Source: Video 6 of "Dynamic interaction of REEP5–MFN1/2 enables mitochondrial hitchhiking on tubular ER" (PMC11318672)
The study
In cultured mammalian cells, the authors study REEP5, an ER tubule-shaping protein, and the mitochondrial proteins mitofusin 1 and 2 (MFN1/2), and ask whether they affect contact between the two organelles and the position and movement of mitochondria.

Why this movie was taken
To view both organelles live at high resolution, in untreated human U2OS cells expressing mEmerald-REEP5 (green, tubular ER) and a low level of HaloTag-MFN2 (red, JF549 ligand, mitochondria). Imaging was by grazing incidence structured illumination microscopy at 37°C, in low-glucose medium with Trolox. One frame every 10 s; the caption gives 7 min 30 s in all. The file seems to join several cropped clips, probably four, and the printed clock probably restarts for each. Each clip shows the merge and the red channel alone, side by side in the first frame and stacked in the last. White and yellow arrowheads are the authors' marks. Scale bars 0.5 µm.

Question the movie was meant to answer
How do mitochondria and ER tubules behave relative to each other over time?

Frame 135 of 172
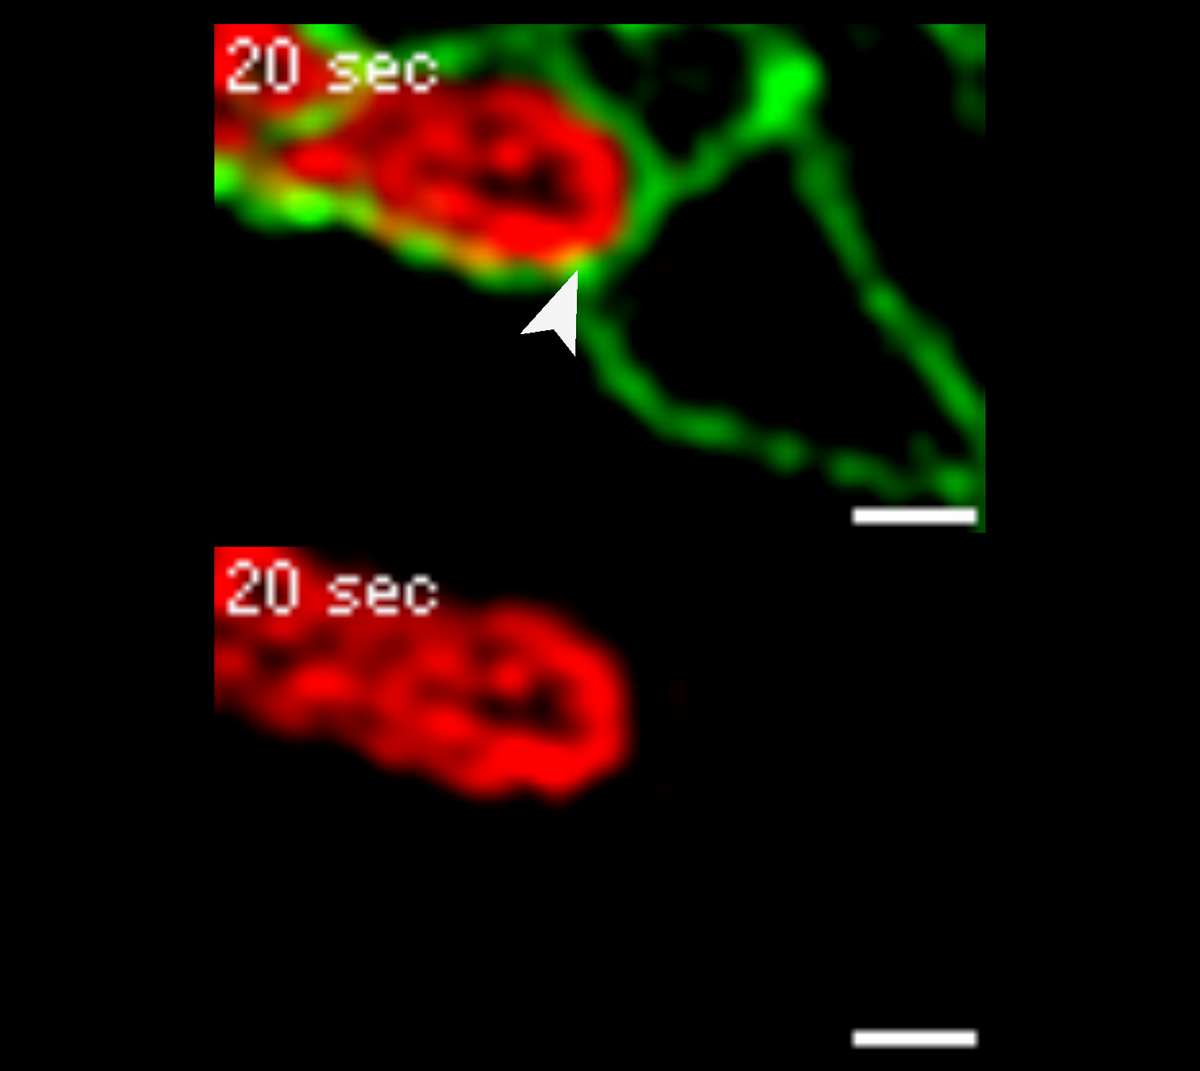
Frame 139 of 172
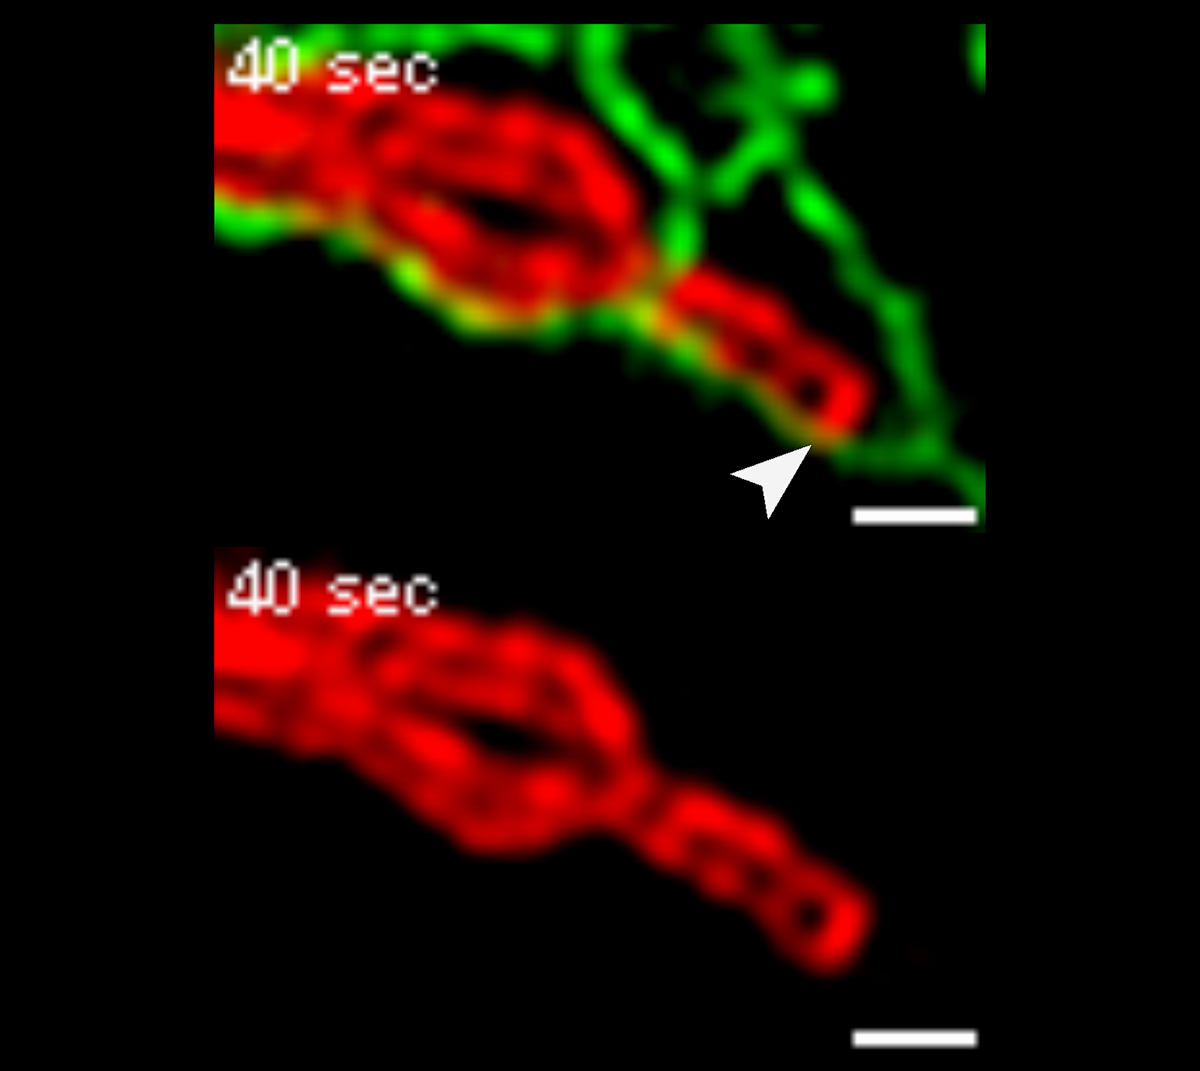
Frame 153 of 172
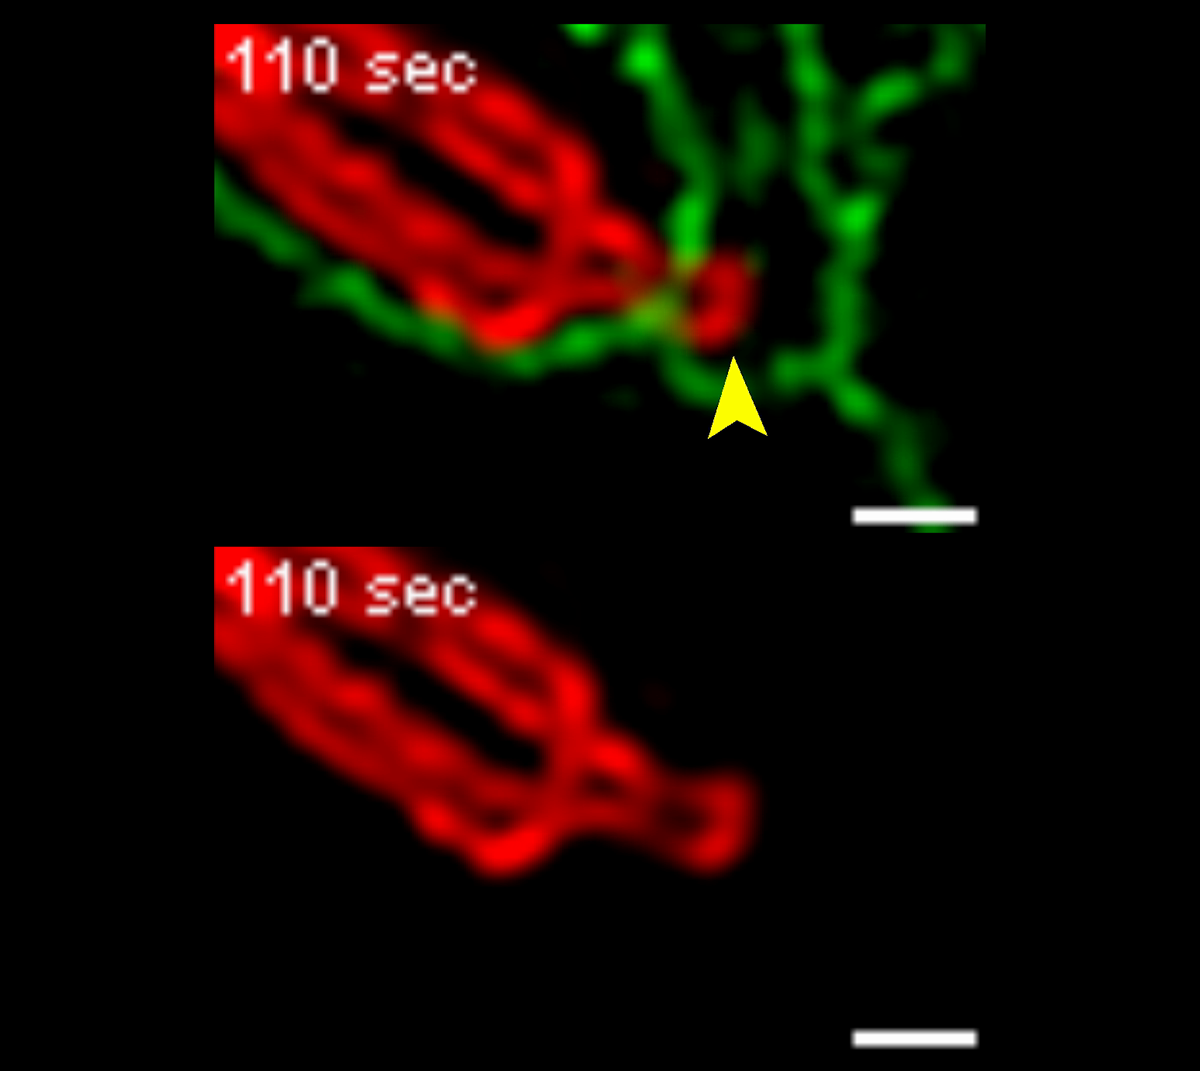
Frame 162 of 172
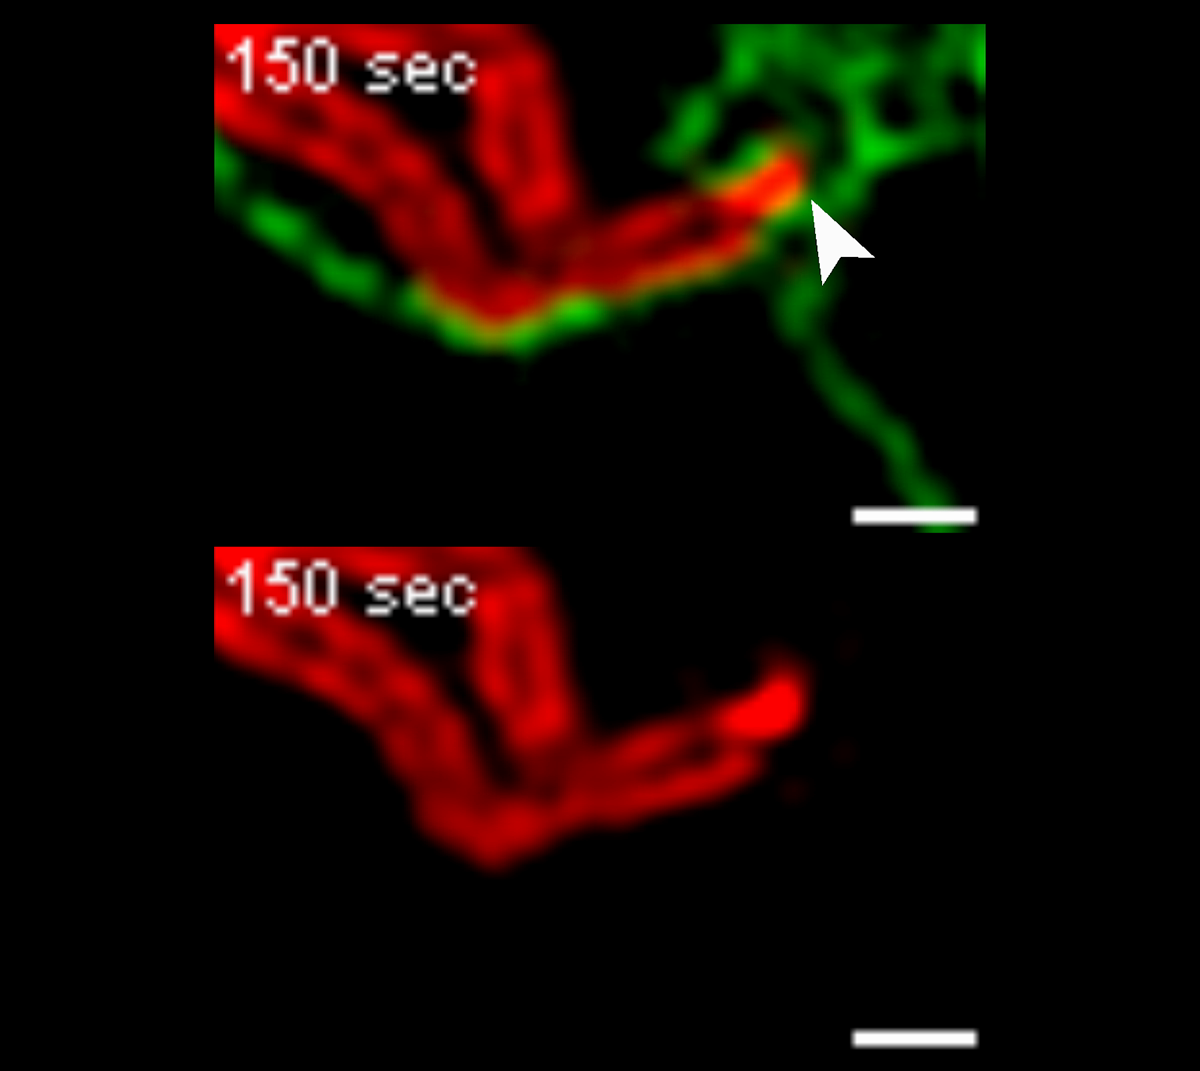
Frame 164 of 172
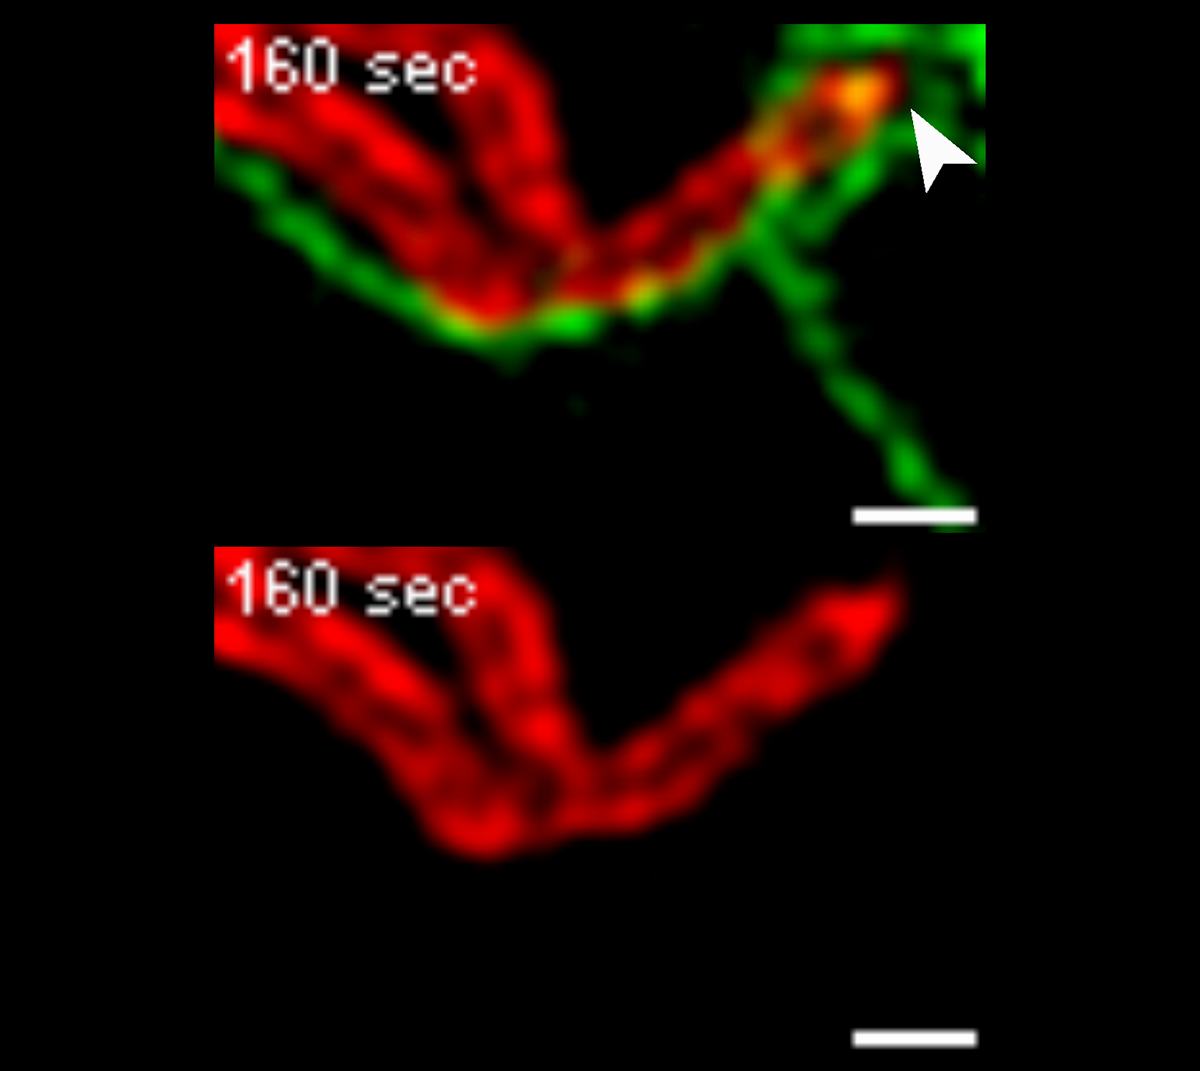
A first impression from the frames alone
Presence of ER at the mitochondrial tip, not at its neck or flank, tracks extension; contact returns because the mitochondrion backs into ER. Seen: from 50 to 110 s the tip sits in an ER-free opening and makes no lasting advance, although ER lies across the neck and along the flank. By 120 s the tip has withdrawn to that ER, and it advances in successive frames to 160 s with REEP5 overlapping it. The third clip gives a weaker parallel: the tip stalls as tip ER thins at 80-110 s. Inference: contact position may matter more than contact amount, and retraction may be a search step that lets a tip find ER again. Recoil started while ER still touched the tip at 40 s, so contact loss cannot be its initial cause. The arrowhead colour change suggests the authors noticed the contact change, so the new part is the tip specificity and the recapture by retraction.

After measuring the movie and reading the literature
Stalled mitochondrial tip withdraws to ER, then extends
In one hand-picked clip (1 of 1 release-and-recatch events shown), a mitochondrial tip with no endoplasmic reticulum (ER) at its end made no headway for a minute, pulled back onto an ER strand already lying over its neck and then moved forward with it; the authors already describe this cycle, and whether ER must be at the tip rather than merely nearby remains undecided.

What cannot be settled comes first. Whether ER must sit at the tip, rather than merely nearby, depends on the control used; retraction as a search step was not supported; and cause could not be tested, since there is no microtubule channel and frames are 10 s apart.

What is seen is one event. In clip 4 a mitochondrial stub's end lies 0.20-0.28 um from any ER at 7 of 7 time points from 50 to 110 s, while ER over its neck and flank stays bright. It makes no advance. Between 110 and 120 s the tip withdraws 0.36 um; the ER rim moves back only 0.05-0.20 um, so mainly the mitochondrion closes the gap. It then advances in 4 of 4 steps with ER at its tip, the rim moving with it from 120 to 140 s.

Other parts of the first reading fail or are insecure. Contact at 40 s is marginal, so recoil in contact is not shown. In clip 3 the tip stops before its ER is lost, and retreats with bright tip ER at 40-60 s. Clip 1 advances once with little tip ER and halts once with it.

Those clips were chosen by the authors, so I tracked unselected tips in Video 7, one cell per label. In the REEP5 cell, tip ER predicts the next advance (rho 0.22, 368 links, 37 tracks) and fewer retractions; in the Sec61b cell it does not. ER on the body behind the tip predicts nothing, which favours the first reader. But surrounding ER also predicts advance. Holding a Gaussian local average constant, the tip effect is nil (0.014, -0.08 to 0.11), although a planted tip-only effect of that size would leave about 0.15. Using a ring that leaves the tip out, a small effect stays (0.11, 0.02 to 0.19). So both tip and neighbourhood may matter. With looser tracking the association was not significant. Low-ER tips that retracted did not significantly regain ER (28 against 10 links, p 0.09).

The paper already reports the core event: movement stops on release and resumes on reattachment, the catch-release-recatch cycle, with this clip as Fig. 3 A''''. Figs. 4, S1 and S2 add no contact-position analysis. What is left is a detail, n=1: neck and flank ER persisted during the 'release', and the tip regained ER by backing onto it. Mitochondrial tubules that extend and retract at ER contacts are known (PMC7478960).

Next: 1 s imaging of many unselected tips with microtubules labelled.

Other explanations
1. ER at the tip, not neck or flank, permits extension. For: clip 4 timing; ring-controlled partial 0.11; body ER 12 px behind the tip predicts nothing (rho -0.04 to 0.08); pooled rho 0.39-0.44 over 31 author-selected steps. Against: exceptions in clips 1 and 3; Gaussian-controlled partial about 0, although a planted tip-only effect of the same raw size gave 0.15 (0.06-0.25). About 0.2.
2. Retraction is a search step. For: clip 4 (n=1); low-ER tips that retract gain ER +0.15 more often than still ones (28 v 10 links, p 0.09). Against: not significant; Sec61b -0.06. About 0.05.
3. Shared microtubule or motor, with contact a by-product. For: nocodazole result (text); KIF5B tubulation at ER contacts. Untestable here; compatible with the best explanation.
4. The tip pushes the ER rim. Equal steps from 120 to 140 s cannot separate push from pull.
5. Focus, masking or bleed-through. Unlikely for clip 4: neck ER is bright while the tip is dark in the same images.

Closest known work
Nearest: PMC11318672 (source; opened): same event, same stop and restart. Left as new: only that neck/flank ER persisted and that the tip backed onto it, n=1.
PMC7478960 (opened): KIF5B-driven tubules extend and retract; 90% of 51 events start at ER contacts. Does not, in passages read, relate ER at the moving tip to stalling or recapture.
PMC10998583 (opened): pulled mitochondrial tubules divide or retract; ER crosses at tubule or tubule-body junction. About fission.
PMC13751628 (opened) and PMC13423487 (opened): C19orf12 and ATL2 link ER contacts to transport machinery; no tip-position analysis in passages read.
PMC6013701 (abstract only): rod mitochondria shorten during retrograde transport; no ER.

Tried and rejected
All Video 7 results, including unfavourable ones. Loose linking: REEP5 rho 0.084, p 0.07; Sec61b -0.071, p 0.04 (before) and +0.093, p<0.002 (after). Tracks of at least 5 frames: REEP5 0.22; after-step 0.13, p 0.018; Sec61b -0.06, p 0.22, with retraction +0.13, p 0.07, opposite in sign. Checks over 3 thresholds and 3 track lengths: REEP5 raw 0.15-0.27, within-track 0.10-0.18, lagged without shared tip position 0.11-0.19, second half of the movie sometimes near 0 (-0.02 to 0.32); Gaussian partial -0.03 to +0.02; Sec61b raw -0.06 to -0.01, within-track -0.06 to -0.16. My first reading, that the tip effect 'vanishes', was too strong: the ring control leaves 0.11. Planted effects were recovered. The clock-repeat check in a check failed and was ignored; frame differences show no repeats.

